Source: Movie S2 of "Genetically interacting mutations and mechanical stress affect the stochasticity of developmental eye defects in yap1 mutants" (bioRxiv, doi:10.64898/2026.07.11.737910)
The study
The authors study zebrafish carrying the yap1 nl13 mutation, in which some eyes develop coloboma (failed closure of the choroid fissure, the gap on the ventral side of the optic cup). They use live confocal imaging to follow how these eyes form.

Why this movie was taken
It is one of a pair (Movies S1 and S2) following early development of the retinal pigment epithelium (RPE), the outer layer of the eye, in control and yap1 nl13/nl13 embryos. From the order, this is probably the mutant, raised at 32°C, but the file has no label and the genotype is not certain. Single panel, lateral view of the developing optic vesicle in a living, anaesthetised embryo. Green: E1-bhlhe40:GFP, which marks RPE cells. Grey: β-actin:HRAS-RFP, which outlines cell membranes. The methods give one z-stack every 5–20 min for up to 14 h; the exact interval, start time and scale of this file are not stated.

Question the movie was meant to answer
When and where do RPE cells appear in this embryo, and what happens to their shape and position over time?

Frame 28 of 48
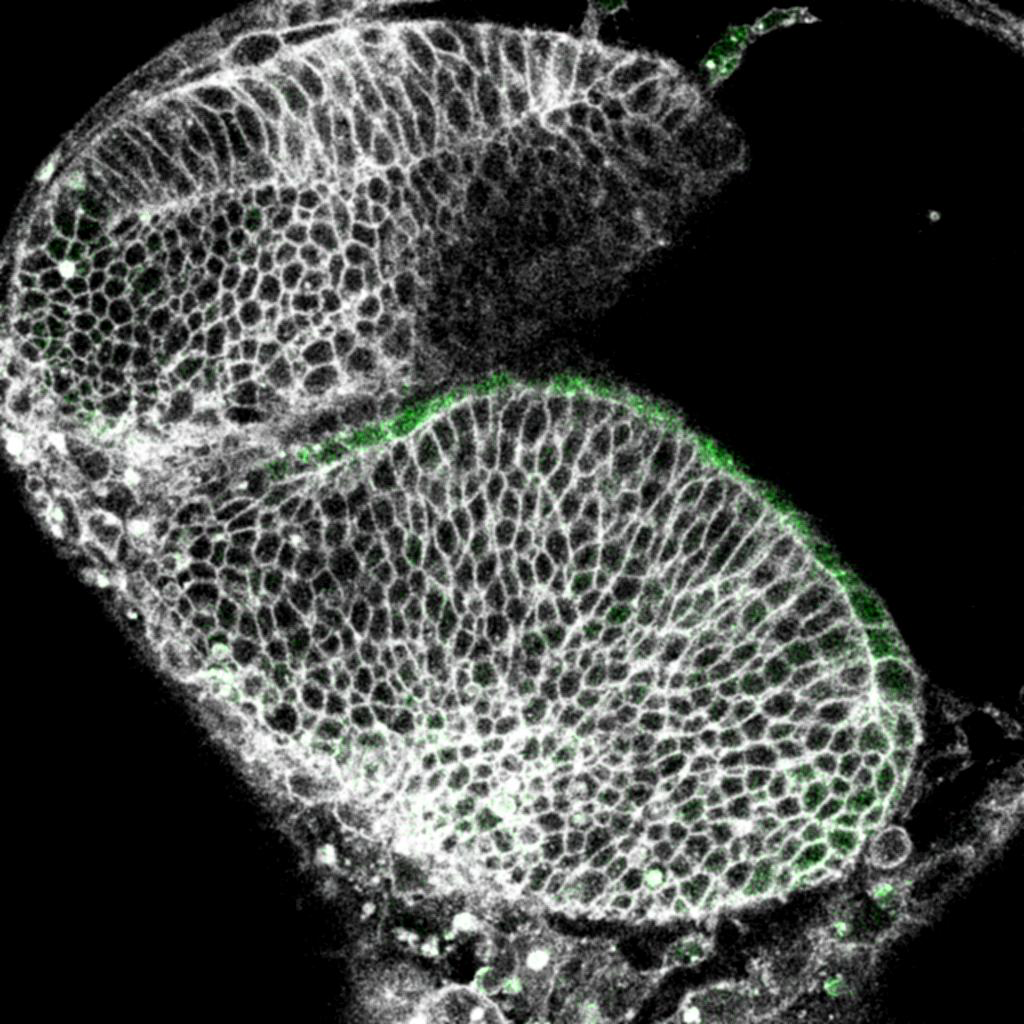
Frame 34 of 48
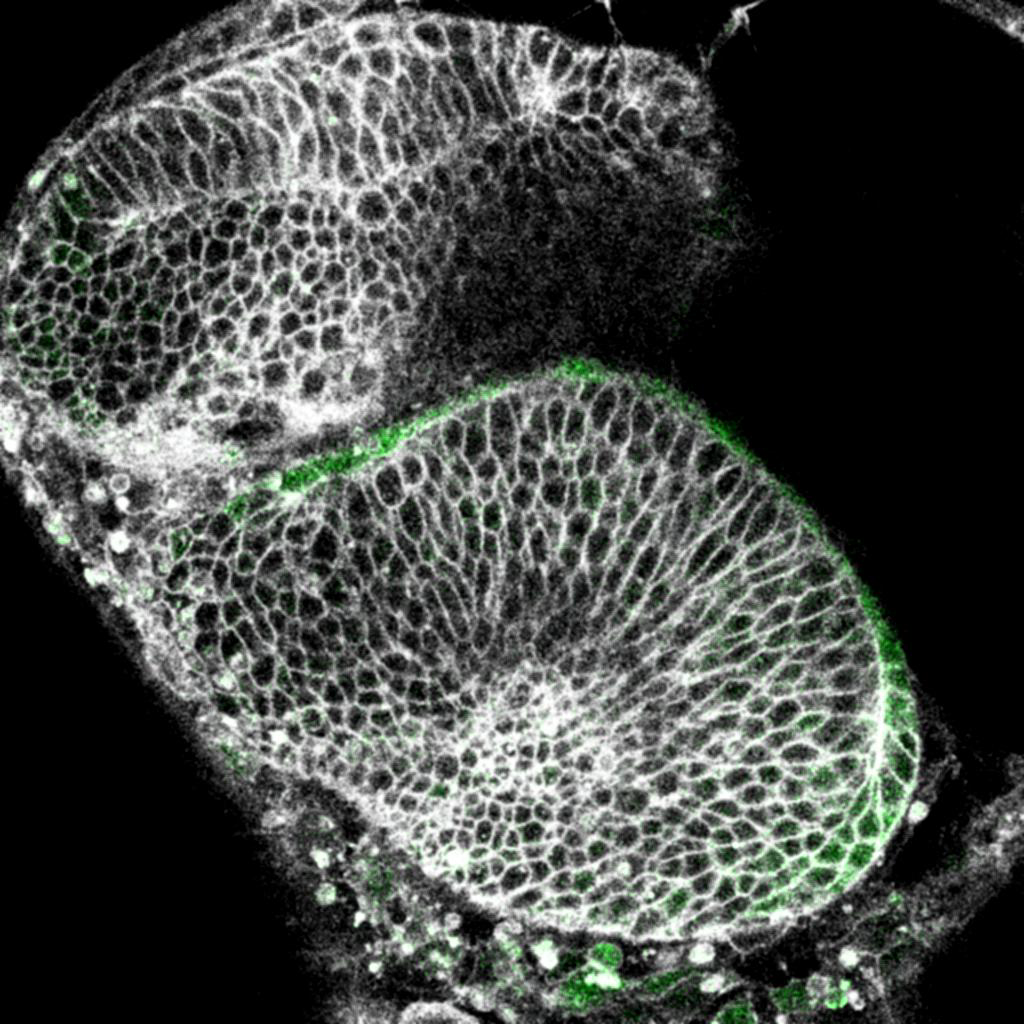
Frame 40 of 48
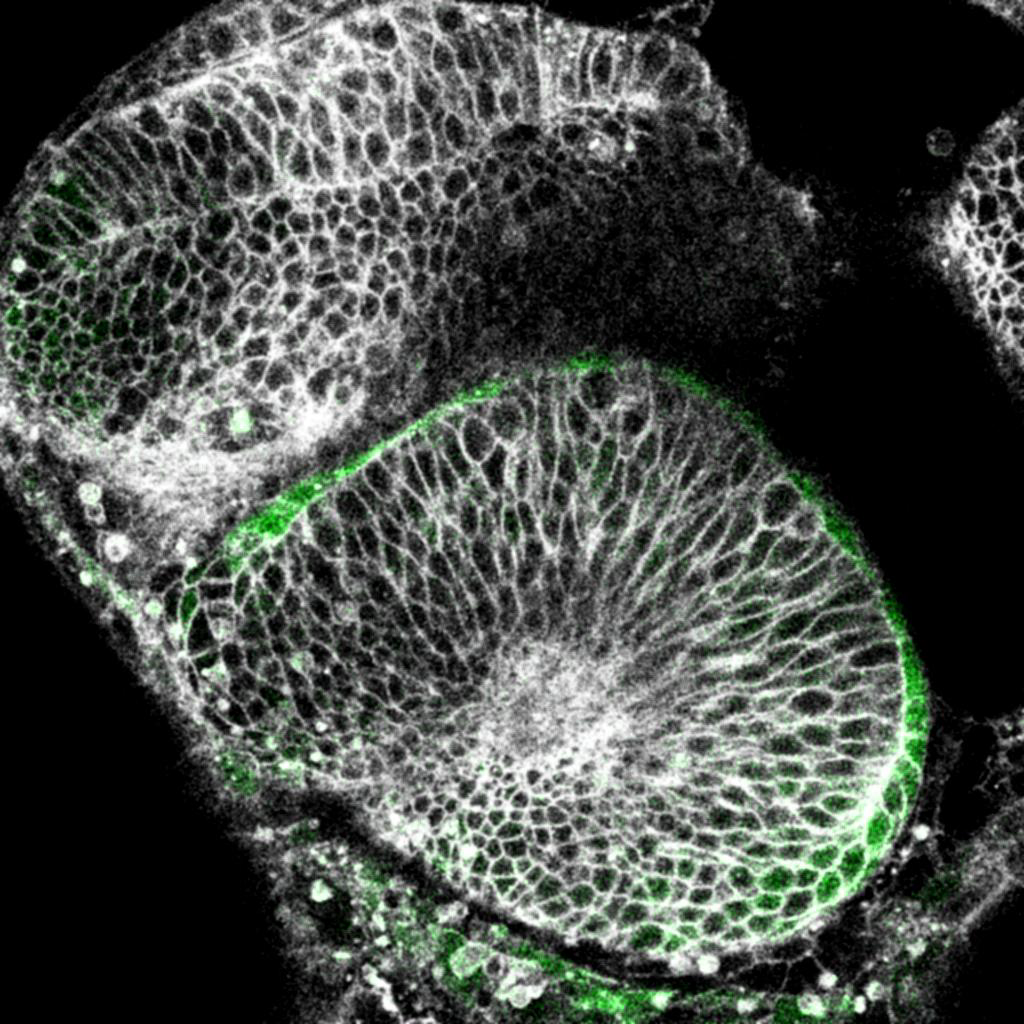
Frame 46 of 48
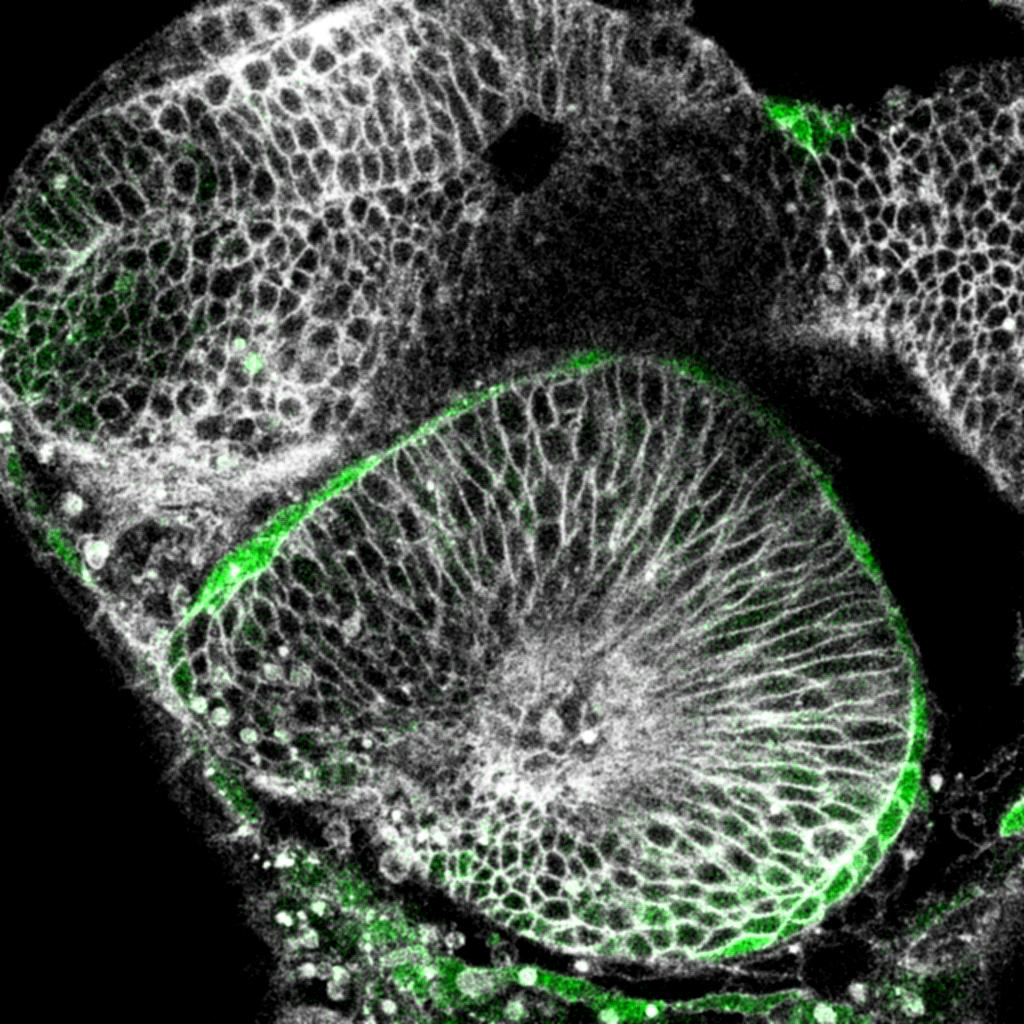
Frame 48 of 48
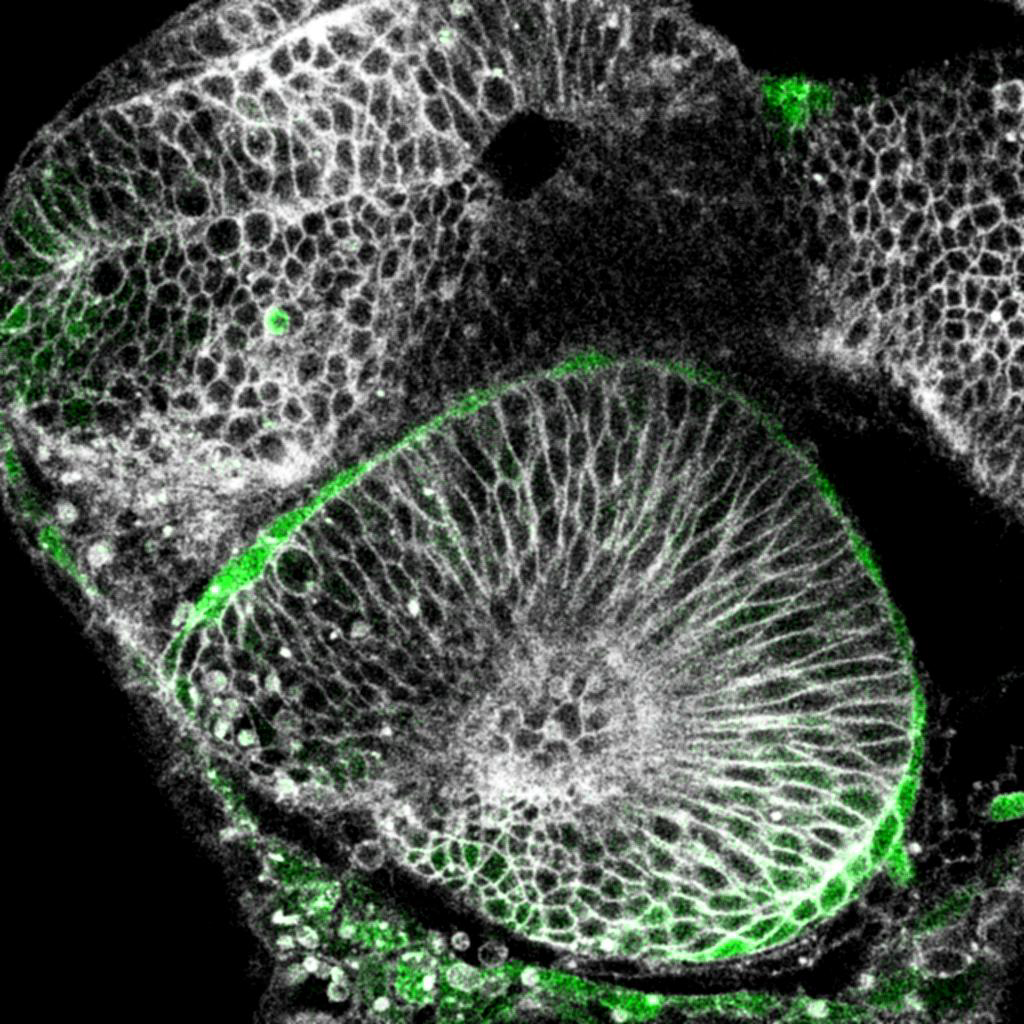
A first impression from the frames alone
Reporter-positive cells near the possible fissure stay polygonal and dim while RPE at the rims flattens. Seen: RPE cells over the back of the retina and at the posterior rim go from tall, to plump, to flat and bright. Dim E1-bhlhe40:GFP-positive cells deeper and more ventral keep polygonal outlines to the end. By frames 37-48 such cells lie on both the anterior and posterior sides of the ventral notch, with no flat bright sheet beside them. Known: this line also labels the future ciliary marginal zone, so GFP alone does not identify RPE. Inference: reporter onset and flattening may be uncoupled here. The cells could be RPE recruits that start the programme but do not flatten, ciliary margin cells, or optic stalk cells. If this is the mutant, unflattened recruits would be a direct route to uncovered fissure margins. A tangential cut through flat cells could also look polygonal.

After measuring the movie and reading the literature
Dim ventral cells are probably normal retinal margin
In this probably mutant fish eye, weakly glowing, many-sided cells on the rear underside lie beside pigment-layer cells that are still flattening, and a smaller or later version of the same pattern appears in normal eyes, as expected from the reporter's known late activity at the retinal margin.

The reader saw RPE flattening at the back of the eye while dim, polygonal E1-bhlhe40:GFP cells stayed near a possible fissure, and asked whether these are RPE recruits that fail to flatten. What would decide this, a CMZ marker, lineage tracing and z-reslices in matched embryos, is not available, so identity remains inferred.

The dim field is real in this embryo, but only from about frame 34: 23/149 ventroposterior cells exceed 20% of rim GFP against 0/56 in dorsoposterior retina, and 41/145 against 0/63 at frame 48. At frame 28 there is no excess (19/140 against 7/60). The rest of the description is too strong. A flat bright sheet rounds the anterior rim at frames 44-48 and a bright wedge lies beside the cells ventroposteriorly at frames 45-48. Plump rim cells become a single row between frames 32 and 43, so the RPE front is still moving when the movie ends. The anterior group is small: 4/61 against 17/91 posteriorly at frame 48, though frames 38-44 show no clear difference.

Control S1 shows the normal order: dim plump cells at the front at frames 34-38, a bright flat sheet there by frames 44-48, and a few dim polygonal cells left inside. The source paper's Fig. 5 shows wild-type and yap1 mutant eyes at 26 hpf with a GFP patch in elongated ventral retinal cells beside the fissure. The paper that built the line reports late posterior, then weaker anterior, CMZ expression from 20-22 hpf, and lineage work shows that future CMZ cells flow round the rim. The inner cells are therefore most likely retinal margin, which is not expected to flatten.

Some measurements go the other way. At a similar lens stage S1 has far fewer such cells (2/133 at frame 36 against 26/145 at S2 frame 48, offset-matched), and in the last frames 14/121 against 26/145. The positive cells are larger than their neighbours at frame 48 (475 against 312 px), though of similar axis ratio. S1's weak green is clipped and tilt is unmatched, so with one embryo each the excess cannot be assigned to the mutation.

The source paper shows what appear to be these frames as mutant Fig. 2B, with the cells visible but undiscussed. It reports no change in RPE number, coverage or flattening and attributes coloboma to later rupture. Compromised ventral RPE generation in nl13 was proposed in 2015.

Verdict: pattern partly confirmed, explanation ordinary; a larger mutant domain is possible but unlikely (0.08).

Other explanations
1. yap1 recruits that start the RPE programme but fail to flatten: 0.07. For: more cells than control at a similar lens stage (26/145 v 2/133). Against: flat sheet forms alongside; control pattern; paper reports no significant change in RPE number or coverage; wild type and mutant patches look alike at 26 hpf (Fig. 5M,N).
2. S2 ends younger than S1: likely contributes (0.6). Lens section just appears at S2 f48, clear by S1 f36. Against as sole cause: the 2/133 count at S1 f36.
3. Tilt and display gain: likely contributes (0.7). S1 median background green is clipped to 0, S2 about 3.5. Offset matching leaves 26/145 v 14/121 in the last frames, so gain alone does not explain it. More tangential cut in S2 is inferred, not measured.
4. Tangential cut through already flat RPE: 0.05. Positives are about 1.5 times neighbours' area at f48 and not different before, far below the eightfold apical enlargement of squamous RPE (PMC8530511). Needs reslices, not available.
5. Optic-stalk cells: 0.05, small anterior group only; untested.

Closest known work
Nearest, PMC8530511 (opened, passages and one long section): made Tg(E1-bhlhe40:GFP); posterior then weaker anterior CMZ reporter from 20-22 hpf; faint transient signal in early neural-retina progenitors. Same line and place; wild type only. Blebbistatin and nocodazole block flattening without stopping GFP, so reporter onset and flattening were already known to be separable. Left as new: only a possible larger domain in one yap1 embryo.
PMC4337729 (opened, passages): lens-averted cells flow round the rim into the CMZ; different reporter.
PMC4582179 (opened, passages): nl13 RPE deficits restricted to the ventral eye around the open fissure; suggests compromised ventral RPE generation. Same idea as the reader's; no live cell shape.
PMC13015408 (opened, passages): yap1-/-;wwtr1+/- fissure cells lose RPE genes and become neural retina; stronger genotype, different endpoint.
PMC7215994 (abstract in search only): pioneer cells at fissure margins lacking RPE markers.

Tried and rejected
Per-movie noise threshold: useless for S1, whose background is clipped to zero; replaced by rim-relative, offset-matched and within-movie comparisons. Radial GFP thickness beyond about 30 deg in S2 discarded: window includes patch cells and tissue outside the eye. Rim minor-axis medians not used: watershed breaks flat cells. An earlier claim that patch cells match their neighbours in shape was narrowed: axis ratio matches, area does not at f48. Single cells were not tracked; the f45-48 wedge may have entered the plane rather than flattened in it.

